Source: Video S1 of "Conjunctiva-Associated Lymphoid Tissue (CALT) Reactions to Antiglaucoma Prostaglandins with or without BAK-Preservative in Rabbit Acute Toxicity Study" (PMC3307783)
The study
The authors put glaucoma eye drops, with or without the preservative benzalkonium chloride (BAK), on the eyes of albino New Zealand rabbits and examine the lymphoid follicles of the conjunctiva (CALT) by in vivo confocal microscopy and, separately, by tissue staining.

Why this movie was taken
It is the surface (x–y) view of a follicle after 0.02%BAK+latanoprost (15 drops of 50 µl, 5 min apart), at the 4 h time point. The focus is kept at 0 µm, the most superficial layer; the paper checks–15 µm the dome layers. No dye is used: grey level is reflected laser light. The paper describes follicles as round or oval, and reads bright (hyperreflective) cells as inflammatory cells; goblet cells can appear as large, bright, round or oval cells. Single panel, 100 numbered frames, labelled OS (left eye); the printed "Cornea Sequence" is the instrument's label. Frame interval and scale are not given for this movie.

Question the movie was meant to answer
What does the follicle surface look like after this treatment, and are inflammatory cells present, and where relative to the follicle?

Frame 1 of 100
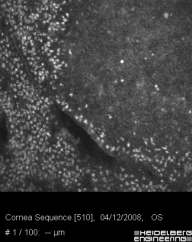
The rabbit conjunctiva carries lymphoid follicles, immune outposts where lymphocytes sit beneath a thin epithelial dome. In mouse CALT the epithelium over the follicle lacks goblet cells [PMC3869694], and in mucosa of this kind it passes antigen from the surface to the immune cells below, while the surrounding epithelium secretes mucin. BAK is a detergent-like preservative that can damage surface membranes and the tear film, and injured epithelium can then release signals that draw in leukocytes. The movie asks whether repeated BAK+latanoprost drops have left inflammatory cells at this follicle's surface after 4 h, and where.

The follicle now appears as a broad, finely granular dome with a curved margin, only part of which is in view. Small, strongly reflecting cells crowd the conjunctiva outside it and line its rim, but only a few, single or paired, lie over the dome itself. Following the paper's reading, this suggests an infiltrate concentrated around the follicle. Reflectance alone cannot identify the cells, and neither small size nor dense packing excludes goblet cells, which in normal rabbit conjunctiva are small and often clustered [PMC10739799]. The dark cleft along part of the rim is probably a furrow where the dome meets neighbouring tissue. One frame cannot show whether any cells are migrating.

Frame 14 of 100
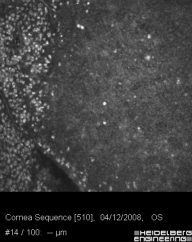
The cells hold their places over this interval: the follicle and its surroundings move together, most rapidly after frame 10, through eye or probe motion. The paired bright cells on the dome, the isolated cells inside the rim and the row along the furrow all keep their mutual spacing, so no migration is detectable. Leukocytes crawl over minutes, about 7 µm per minute for lymphocytes in mouse CALT epithelium [PMC3869694], and this stretch is probably too short to show it, so stillness does not argue against an infiltrate.

The shift exposes more of the follicle margin, where the same division continues. Reflective cells crowd the neighbouring conjunctiva and thin out abruptly at the dome, which carries only scattered cells, including a newly visible, very bright pair just inside its edge. This supports a perifollicular accumulation, though a local difference in epithelial cell type could produce a similar boundary.

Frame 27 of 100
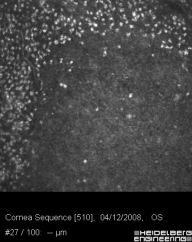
The follicle keeps its sparsely occupied dome, and a second side of its margin now shows the same division. The whole tissue slides steadily past the lens, carrying the paired cells and isolated dome cells with their spacing unchanged, so no cell visibly crawls, enters or leaves. Reflective cells now form a continuous arc along two sides of the dome, so the exclusion follows the follicle's outline and is not confined to the first furrow, which has left the field. One end of another furrow is just entering beyond the new rim.

The border is less abrupt on the newly exposed side, where small clusters and a short row of cells reach just inside the rim. That fringe could be leukocytes gathering at the dome edge, perhaps guided by signals from BAK-stressed epithelium, but it could equally be a gradual transition from goblet-rich to follicle-associated epithelium. The fairly even spacing of many cells outside keeps goblet cells plausible, and without an untreated follicle the drops cannot be credited with this pattern.

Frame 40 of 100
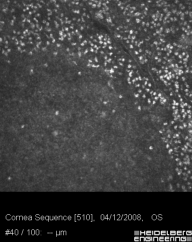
The follicle dome keeps its sparse surface population, while reflective cells crowd a third stretch of its margin, so the accumulation now traces an arch around the dome. The tissue slides past the lens, fastest after frame 36, and the isolated dome cells keep their spacing, so no crawling is detectable.

A narrow furrow runs through the crowded zone outside the dome, with reflective cells on both of its sides. The furrow therefore does not set the limit of these cells; they stop at the follicle's own edge. This fits either leukocytes gathering around the follicle or a switch to goblet-poor dome epithelium, though curvature could also place dome and surroundings at different epithelial depths.

Just inside the rim, a faint, elongated structure keeps its shape throughout. It might be a dendritic cell process, but a mucus strand or epithelial fold is equally possible.

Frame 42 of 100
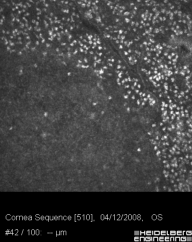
The follicle and its surroundings do not visibly change over these two frames. The isolated dome cells and the small clusters at the rim slide together and keep their spacing, so the interval shows no crawling or recruitment.

The shift does bring more of the neighbouring conjunctiva into view. A small dark pit lies there beside a hazy, reflective patch, whose edge was already visible at frame 40. This is probably a surface depression or crypt opening with mucus or uneven epithelium around it, though a fold dipping out of the focal plane would look similar. The reflective cells are also not uniform outside the follicle: they leave a small, sparsely occupied patch and elsewhere gather into tight, rounded groups. Such groups could be leukocyte clusters or goblet cells around small mucous crypts. Low cell density is therefore not unique to the dome, but only the dome shows it across such a broad, continuous area.

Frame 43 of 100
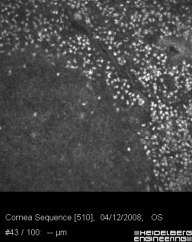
The follicle and its surroundings show no biological change over this single frame. The whole tissue slides by a few cell widths, and the isolated dome cells, the rim clusters and the rounded group beside the furrow keep their arrangement. A cell crawling on its own would break that pattern, but one frame interval is probably far too short for leukocyte migration to show.

The slide brings more of the neighbouring conjunctiva into view, where the hazy reflective patch continues on the far side of the dark pit. The patch therefore surrounds much of the pit, and few distinct reflective cells appear within it. This modestly favours a surface depression or crypt opening with mucus or altered epithelium around it, although a local fold remains possible. It adds nothing to decide whether the crowded cells are leukocytes or goblet cells.

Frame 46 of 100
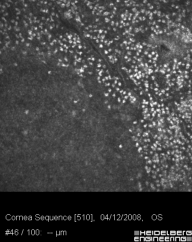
The follicle and its surroundings again show no biological change. The tissue slides sideways in small steps over these three frames, and the dome cells, the rounded group beside the furrow and the ring of cells around the sparse patch all keep their arrangement, so no cell is seen to crawl, arrive or leave.

The slide reveals more of the conjunctiva away from the dome, where reflective cells merge into a broad, tightly packed aggregate, larger than the rounded groups noted earlier, with a short dark cleft just beyond it. Another bright, granular area borders the hazy patch on the far side of the pit. The conjunctiva is therefore unevenly populated well away from the rim, and this stretch shows no simple fall in density with distance from the follicle. That weakens the idea that cells gather specifically at the dome edge. A more widespread infiltrate, or goblet cells clustered around folds and crypts, would fit equally well.

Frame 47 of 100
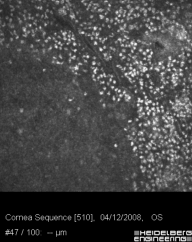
The follicle and its surroundings show no biological change over this single frame. The tissue slides by a few cell widths as one sheet: the isolated dome cells, the rounded group at the rim and the ring around the sparse patch all keep their arrangement, so no cell visibly crawls, arrives or leaves.

The slide exposes more of the broad aggregate away from the dome, where reflective cells pack so tightly that many lose their separate outlines. The bright, granular area beyond the pit has a similar merged texture and now looks like a compact mass at the edge of the hazy patch. Both could be leukocyte clusters, or goblet cells and mucus gathered around folds. Cells overlapping in depth would also blur together, so merging alone does not favour either. These masses lie outside the follicle, while its dome stays sparsely occupied, which again fits a wider conjunctival pattern as well as recruitment to the rim.

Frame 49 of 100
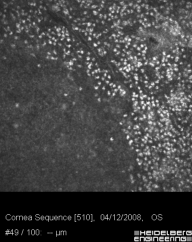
The follicle and its surroundings show no biological change over these two frames. The tissue slides as one sheet, first sideways and then also along the other axis. The bright dome cell near the rim, the paired dome cells and the ring around the sparse patch keep their arrangement, so no cell is seen to crawl, arrive or leave.

The slide brings more of the dense aggregate into view. It now looks like a compact, roughly rounded mass, with more separate reflective cells on its far side, so it seems to be a local cluster within a populated conjunctiva. Its grains look finer and more closely spaced than the plump, separate cells nearer the dome. They could be smaller cells, such as clustered leukocytes, or goblet cells cut at another level where the surface curves. The difference hints that the reflective cells may not all be one type, but reflectance cannot settle it.

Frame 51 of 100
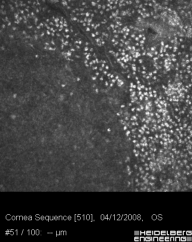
The follicle and its surroundings show no biological change over these two frames. The tissue slides as one sheet, mostly along the axis that exposes more of the dome, and the bright dome cell near the rim, the ring around the sparse patch and the dense aggregate keep their arrangement. No cell is seen to crawl, arrive or leave.

The slide extends the follicle's margin a little farther, and the division holds: reflective cells crowd the conjunctiva right up to the rim, while the newly exposed dome surface carries almost none. Along this stretch a few fainter cells lie just inside the rim, separated from the crowd by a narrow, cell-poor strip. They could be leukocytes at the dome edge, but goblet cells across a shallow groove, lying slightly out of focus, would look the same. The dome's exclusion of these cells is therefore consistent along the visible margin, but its cause remains open.

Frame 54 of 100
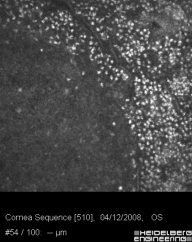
The follicle and its surroundings show no biological change over these three frames. The tissue slides as one sheet, exposing more dome, and the isolated dome cells, the faint cells inside the rim and the dense aggregate keep their arrangement, so no cell is seen to crawl or be recruited.

The newly exposed dome carries one strongly reflecting cell, alone and a short way inside the rim. It came into view with the tissue, so it was not seen migrating there. It could be a leukocyte in or on the dome epithelium, but an occasional goblet cell would look similar.

The cell-poor strip noted at frame 51 now shows a thin line running along it, between the faint cells and the crowd, much like the line beside the furrow. That modestly favours a shallow groove, with the faint cells on its dome-side bank. The dome therefore excludes most of these cells but not all, and the edge is probably partly a surface fold as well as a change in cell population.

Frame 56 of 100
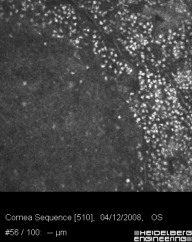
The follicle and its surroundings show no biological change over these two frames. The tissue slides in the same direction as before, and the isolated dome cells, the faint cells inside the rim and the dense aggregate keep their order and neighbours, so no cell is seen to crawl, arrive or leave. Cells farther along the newly exposed margin shift slightly more than those near the furrow, but this graded skew is what tissue motion during a line-by-line scan would produce, not migration.

The slide exposes a little more of the rim, where a small, loose group of reflective cells lies on the dome side of the cell-poor strip. The bright dome cell I called alone at frame 54 is therefore close to this group. It could be an outlying member of a leukocyte fringe at the dome edge, or of a goblet-cell patch that thins out toward the follicle. Its stronger reflectance does not decide between them, and the dome's broad interior remains almost free of such cells.

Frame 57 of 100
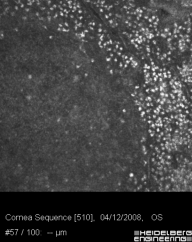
The follicle and its surroundings show no biological change over this single frame. The tissue slides almost uniformly as one sheet, exposing slightly more dome. The isolated dome cells, the bright dome cell near the loose group, the rim clusters and the crowd outside keep their arrangement, and no cell is seen to crawl or be recruited.

A thin line just inside the rim, running from a tight cell cluster toward an isolated dome cell, becomes clearer, while the line beside the furrow fades a little. This is probably a slight change in focus, not a process growing out within one frame. The two lines run roughly parallel, which modestly favours a shallow epithelial fold, although a mucus strand or a dendritic cell process remains possible. Contact between the cluster and the dome cell cannot be inferred.

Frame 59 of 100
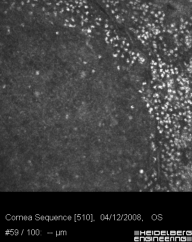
The follicle and its surroundings show no biological change over these two frames. The tissue slides steadily, and the isolated dome cells, the paired cells and the rim clusters keep their neighbours, apart from a graded skew along the margin. No cell is seen to crawl, arrive or leave.

The line beside the furrow is distinct again, while the one just inside the rim no longer runs as clearly toward its isolated dome cell. This reversal supports my reading that such changes come from focus, and argues against a process growing or retracting. The line in the cell-poor strip now looks like two close parallel lines. That would fit the two edges of a narrow epithelial groove, but one frame near the resolution limit is weak evidence, and mucus lying in the groove remains possible.

The slide also brings back part of the dome interior that was in view earlier. It still carries only a faint reflective cell or two, so its sparse occupancy has not changed in the meantime.

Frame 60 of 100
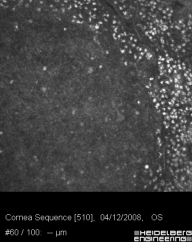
The follicle and its surroundings show no biological change over this single frame. The tissue slides onward as one sheet, and the isolated dome cells, the rim clusters and the crowd outside keep their neighbours. No cell is seen to crawl, arrive or leave.

The slide brings back a narrow strip of dome interior on the side away from the crowded conjunctiva, with two small, well-separated reflective cells at the edge of the field. They are not newcomers. Both lie where isolated dome cells lay at frame 27, and the outer one is the bright dome cell already present in frame 1. They have therefore kept their places among their neighbours while out of view, and they show that the scattered dome cells are not confined to the rim. They could be leukocytes in or on the dome epithelium or occasional goblet cells, but are far too sparse to make the interior resemble the surroundings.

The line in the cell-poor strip now reads mostly as a single line, so it does not yet separate a groove from a mucus strand.

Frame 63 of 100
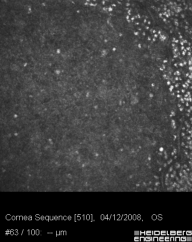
The follicle and its surroundings show no cell movement over these three frames. The tissue slides diagonally as one sheet, slowly at first and faster after frame 61. The isolated dome cells, the rim clusters and the two interior cells at the far side keep their spacing, so no leukocyte is seen to crawl or be recruited. The bright dome cell of frame 1 is now clearly back in view, with its dimmer partner beside it, so the view is coming round to the part of the follicle where it began.

The slide exposes the next stretch of rim, where the cell-poor strip appears to bend toward the dome as a dark, curved band flanked by thin lines, with reflective cells on both sides. It passes around the edge of a rounded, densely populated area outside the dome, which favours a shallow epithelial groove around a small conjunctival fold or mound. The loose group inside the rim continues here as a wider fringe of dimmer cells on the dome side. They could be leukocytes at the dome edge, or goblet cells seen at another level where the surface folds. The dome interior remains sparsely occupied.

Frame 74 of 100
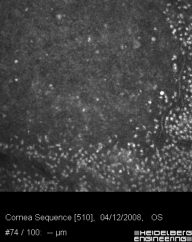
The follicle comes full circle in view. The isolated and paired dome cells of frame 1 now lie together on the near side of the dome, in the arrangement they had then, and the broad dark depression at the field's edge is the end of the furrow seen in frame 1, with reflective cells on both banks. Between that furrow and the mound lies a new stretch of margin, where the division holds: reflective cells crowd the conjunctiva and the dome stays sparse. Pieced together with the earlier arch, this cell-rich border runs round nearly the whole dome, as expected of a round or oval follicle. It fits either leukocytes gathered around the follicle or goblet-poor dome epithelium within goblet-rich conjunctiva. The tissue slides as one sheet, pausing briefly around frame 66, and no recruitment is seen.

The new border is looser: cells thin out over several cell widths with no continuous groove along it, so a fold is not needed to produce the contrast. The groove noted at frame 63 curves around a rounded, densely populated mound outside the dome, perhaps a small conjunctival fold.

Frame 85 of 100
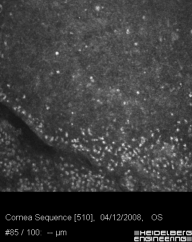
The follicle keeps its sparse dome, and the furrow of frame 1 returns along its margin. The isolated bright cell, its partner and the close pair on the dome lie at the same distances from each other as in frame 1, and the reflective row, one or a few cells wide, again follows the furrow's dome-side bank. Toward the new, looser stretch of border this row widens into the broad belt seen at frame 74, and the furrow tapers out along it. No landmark cell has crawled while the view toured the follicle.

Reflective cells crowd the far bank too, so the furrow does not set their limit. Both the far bank and the row look dimmer than in frame 1 while the dome does not, probably because they now lie nearer the dim edge of the field or slightly out of focus, so this is not evidence that cells have left. A rounded, partly outlined cell group beyond the furrow could be a crypt or a small mound.

The tissue slides fastest around frame 82, and the interior cells keep their spacing, so no recruitment is seen. A rim lined this way fits leukocytes gathering or goblet cells persisting at the dome's edge.

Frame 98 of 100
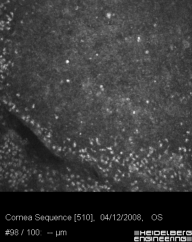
The follicle keeps its sparse dome and shows no sign of recruiting cells over this interval. The tissue barely drifts until frame 96 and then slides a little faster, while the interior cells and the row along the furrow keep their spacing.

The slide brings back the edge of the crowded margin that stood beside the furrow in frame 1. Its cells could already be glimpsed at the edge of the field around frame 87, so they came in with the tissue. Reflective cells therefore border the dome on two sides in this view alone, as expected around a rounded follicle.

At the looser border, several cells look short, elongated or curved, and one is tapered with a thin extension that persists throughout. Such shapes would suit some leukocytes, perhaps a dendritic cell, better than uniformly round goblet cells. They are not special to this border, however: elongated profiles are about as common in the crowd of frame 1, and overlapping neighbours could produce them. The movie supports a perifollicular arrangement of reflective cells, but not their identity, their arrival or a drug effect.

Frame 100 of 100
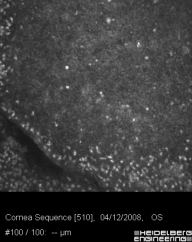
The follicle ends the movie where and as it began, with a sparsely occupied dome beside the furrow of frame 1, and no cell is seen to crawl, arrive or leave. The tissue slides as one sheet, faster after frame 99. Cells at the looser border shift more than those deep in the dome, so their spacing stretches slightly along the slide, as scan skew would produce.

The short, elongated cells at that border keep their shapes and lie in different directions, and the stretch is only about 4%, so motion cannot explain them. Some could be leukocytes, but goblet cells cut obliquely or touching neighbours remain possible. Among them, a small ring of reflective cells persists around a darker centre, perhaps goblet cells around a tiny crypt opening or a chance grouping of leukocytes.

Reflective cells therefore lie mainly around the follicle, with few over its dome. If they are inflammatory, as the paper reads such cells, the reaction is mainly perifollicular at this depth. Attributing it to BAK+latanoprost would need untreated follicles and tissue staining.

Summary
The conjunctival follicle houses lymphocytes beneath a thin epithelial dome. In mouse CALT this dome epithelium lacks goblet cells [PMC3869694], while the conjunctiva around it secretes mucin. Here the dome is finely granular, with only scattered reflective cells, while such cells crowd the conjunctiva around it.

The tissue slid past the lens, so the view toured the margin: a furrowed side in frame 1, an arch by frame 40, another side through frames 43–63, a looser border at 74, and the furrow of frame 1 again by 85. The dome cells of frame 1 were already returning at frames 60–63. The circuit closed, and reflective cells border nearly the whole dome, roughly 0.4 mm across if the frame spans this instrument's usual 400 µm [PMC2603426].

The landmark cells kept the same arrangement from frame 1 to 100, within about 2 µm for most dome cells. The companion depth recording (Video S2) starts on this same follicle, and most cells hold the same places there too. Lymphocytes in mouse CALT epithelium move about 7 µm per minute [PMC3869694], and this type of microscope can record up to 30 frames per second [PMC2994731]. The movie may therefore last only seconds, too little for migration to show.

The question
The movie answers this partly. It clearly shows the surface pattern: a broad, apparently rounded dome with few bright cells, singly or in small groups, surrounded by a crowded conjunctiva that reaches the rim and sometimes just inside it (frames 1, 43, 54, 60 and 100). On the same scale, the crowd holds roughly 3,000–4,000 reflective cells per mm², at least seven times the dome's density. If these cells are inflammatory, as the paper reads such cells, they are mainly perifollicular at this depth. Dense aggregates away from the rim (frames 46–54) also fit a wider infiltrate.

Identity remains unproven here, because goblet-rich conjunctiva around goblet-poor dome epithelium would look similar, but outside evidence favours leukocytes. After the same regimen, about 63% of cells on conjunctival imprints at 4 h carried the leukocyte marker CD45, the imprints showed no goblet cells, and confocal imaging showed infiltration around and inside follicles that saline did not cause [PMC2731833]. Around the follicle given bimatoprost with less BAK (Video S3), such cells are mostly two to three times sparser. Normal rabbit goblet cells average about 1,150–2,030 per mm² in bulbar and fornix conjunctiva [PMC10739799], below the density here. These comparisons involve other eyes and sites. Without an untreated follicle or an earlier time point, the movie alone shows neither recruitment nor a drug effect.

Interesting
1. The same dome cells reappear in the same arrangement after the circuit (frames 1 and 100) and in Video S2, where they fade as the focus deepens, so they lie superficially. They could be epithelial, resident leukocytes or simply slow migrants. I am confident of the match, but not of its meaning. Timed imaging of these landmarks over 30–60 minutes would separate stationary from crawling cells.

2. Furrows border parts of the dome, with reflective cells on both banks (frames 1, 43 and 100), and a pit lies in a hazy patch nearby (frames 43 and 54). Such recesses might hold mucus or prolong drop contact. The furrows are fairly certain, and the one in frame 1 stays dark over the first deeper planes of Video S2; retention is a guess. Fluorescent tracer drops could test it.

3. The reflective cells may be mixed: plump cells near the rim, a finer-grained aggregate farther out (frame 54), and short, elongated cells at the looser border (frame 100). Confidence is low, since elongated profiles are about as common in the crowd of frame 1, and depth and overlap alter shape. Mapping the imaged site to sections stained for mucin and CD45, with vehicle-treated controls, would test it.

